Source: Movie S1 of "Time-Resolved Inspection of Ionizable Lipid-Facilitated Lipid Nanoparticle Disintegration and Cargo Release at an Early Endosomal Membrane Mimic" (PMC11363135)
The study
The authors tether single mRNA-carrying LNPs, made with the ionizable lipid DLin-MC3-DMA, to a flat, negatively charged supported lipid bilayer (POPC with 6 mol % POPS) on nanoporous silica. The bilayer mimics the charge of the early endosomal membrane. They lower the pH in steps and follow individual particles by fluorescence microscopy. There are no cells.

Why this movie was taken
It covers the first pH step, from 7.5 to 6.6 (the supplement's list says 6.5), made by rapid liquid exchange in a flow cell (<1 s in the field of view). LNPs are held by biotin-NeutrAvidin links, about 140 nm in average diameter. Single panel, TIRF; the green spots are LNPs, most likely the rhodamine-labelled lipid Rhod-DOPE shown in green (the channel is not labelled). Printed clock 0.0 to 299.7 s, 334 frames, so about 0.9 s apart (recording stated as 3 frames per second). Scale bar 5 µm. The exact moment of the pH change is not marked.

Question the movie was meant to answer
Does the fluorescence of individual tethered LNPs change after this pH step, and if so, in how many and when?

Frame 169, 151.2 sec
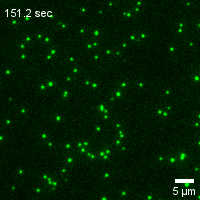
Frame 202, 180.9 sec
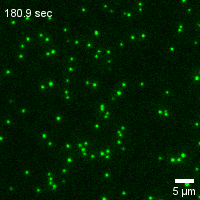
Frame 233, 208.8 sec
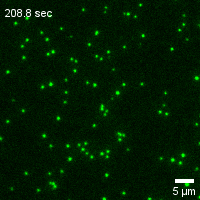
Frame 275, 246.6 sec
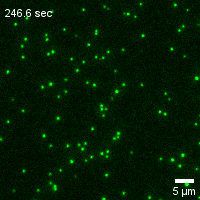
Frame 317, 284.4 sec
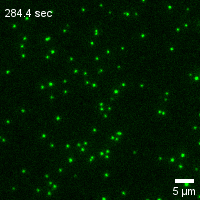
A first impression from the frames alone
One immobile LNP loses all signal within a single frame, with a faint one-frame halo. Seen: the LNP is present up to 206.1 s and absent from 207.0 s onward. Its neighbour is unchanged, and no other particle gained its signal. My frame-by-frame notes record a slight rise in the membrane signal 1.3-3 µm around the site in one frame, about three times the usual variation. Established: labelled lipid released into a fluid bilayer at a few µm²/s would thin out in about a second. Inference: a rare full fusion at a pH where most MC3 is probably not protonated enough. The event is an outlier and may mark an LNP with an atypical surface or tight membrane contact. Detachment remains possible.

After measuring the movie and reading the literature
One particle probably melts into the membrane at pH 6.6
One tethered drug-delivery particle out of roughly 95-100 vanishes between two frames, with a faint and brief glow around its site, most likely the rare fusion that the source paper itself counts at this mild acidity (about 3% of particles).

The first reader saw one nearly immobile lipid nanoparticle disappear between 206.1 and 207.0 s with a faint halo, and inferred a rare, anomalous fusion. 

What cannot be settled comes first. Halo growth and conservation of signal, the tests named by the first reader, gave no support in this decimated 8-bit movie. There is no mRNA channel and no pH 7.5 control movie, so neither cause nor mechanism is tested. 

The disappearance is real: one particle of roughly 95-100. It was fixed to about 0.13 px for its last 50 frames and lost about 90% of its signal in one frame. The neighbour stayed bright, no frames repeated, and nearby particles were already present before the loss. 

The halo is weaker than first described. Against later frames the surrounding ring exceeded 201 controls, but it was already raised before the loss. Compared directly, after minus before, the rise was 1.49 grey levels in frame 231, matched by 0.6% of 494 controls, and 0.40 in the next frame, which is noise. The fit is centred on the site, although a masked centroid lay about 4 px off. 

The next pH step supplies a positive control. In Movie S2 an LNP turns into a spreading, fading disc around its site, and 19 of 29 scorable strict losses show a ring rise; Movie S3 gives 1 of 2. The 10 S2 losses without a first-frame rise show that the test is not decisive for a single event. I put fusion at about 80% and detachment at about 15%. 

The kind of event is in the source paper. It states that about 3% of LNPs fuse at pH 6.6, after an average of around 200 s, with these events marked by hand. Fig. 1e,f plot the slow rise, Fig. 2 shows lipid dye lost from a spot and appearing around it, Fig. 4b plots single pH 6.6 events, and Fig. S4 shows matching losses for siRNA particles. Whether this exact particle was scored cannot be told. A follow-up paper counts fusion at similar pH steps (PMC12673520); an earlier assay with untethered LNPs saw no collapse at pH 6.6 (PMC9798854). 

The outlier framing is not supported. The paper's ionization curve has its inflection at pH 6.6, and this particle's average brightness, though the paper finds smaller particles favoured, lies within the scatter of Fig. 4b. Nothing is left as new.

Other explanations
1. Tether failure and loss into flow: about 15%. For: one-step loss; the halo is weak in the paired test; a bright spot seen in frame 33 only (x 126, y 24) suggests that particles can pass through the field from solution. Against: no departing spot within 18 px; a centred ring rise is not expected; the paper estimates ~70 biotin-lipids per LNP, though the number of engaged tethers is unknown. 2. Detachment plus a chance background fluctuation or out-of-focus passer: included in the 15%; a ring rise this large occurs by chance about 1% of the time. 3. Photobleaching or blinking: about 1%; a many-dye particle should fade gradually and the neighbour is steady. 4. Focus, encoding, merging or a large jump: about 2%; neighbours unchanged, no new spot nearby. 5. Loss unrelated to pH: a question of cause, untestable without a pH 7.5 movie.

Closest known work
PMC11363135 (source, opened): same movie, pH step, label and class of event; nothing is left as new. PMC12673520 (opened at passages): tethered LNPs, ~100 ms Rhod-DOPE loss, fusion counted at steps 7.4, 6.5, 6.0 and lower; differs by serum treatment. PMC9798854 (opened at passages): untethered LNPs on a similar bilayer, collapse or aggregation not observed at pH 6.6; differs by binding geometry and readout (intensity increases). PMC3150058 (search listing only, not opened): single-virus fusion on a supported bilayer.

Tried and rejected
Unmasked ring and local-median statistics: moving neighbours gave control values up to 5.1. A check comparison: the ring was already raised before the loss, so the paired test of a check is now the main halo test, and it weakens the claim, especially for frame 232. The S2 count in a check (19 of 29, threshold 1.5) included mis-timed track ends and took the best of three frames; replaced by the strict set in a check, which happens to give 19 of 29 as well. Halo growth and conservation: no support. The masked halo centroid was displaced 3.6-4 px to the left in frames 231-232, which counts against centring unless due to masking of the right-hand neighbour; the 2D fit gave ~1 px. Blind patch scan: unspecific, edge-dominated in S1 and insensitive in S2. Frame 32 patch: glow at the top edge, source outside the field; frame 42 patch: nothing convincing by eye. Other S1 track ends viewed were moving or occluded particles; not every track end was viewed.

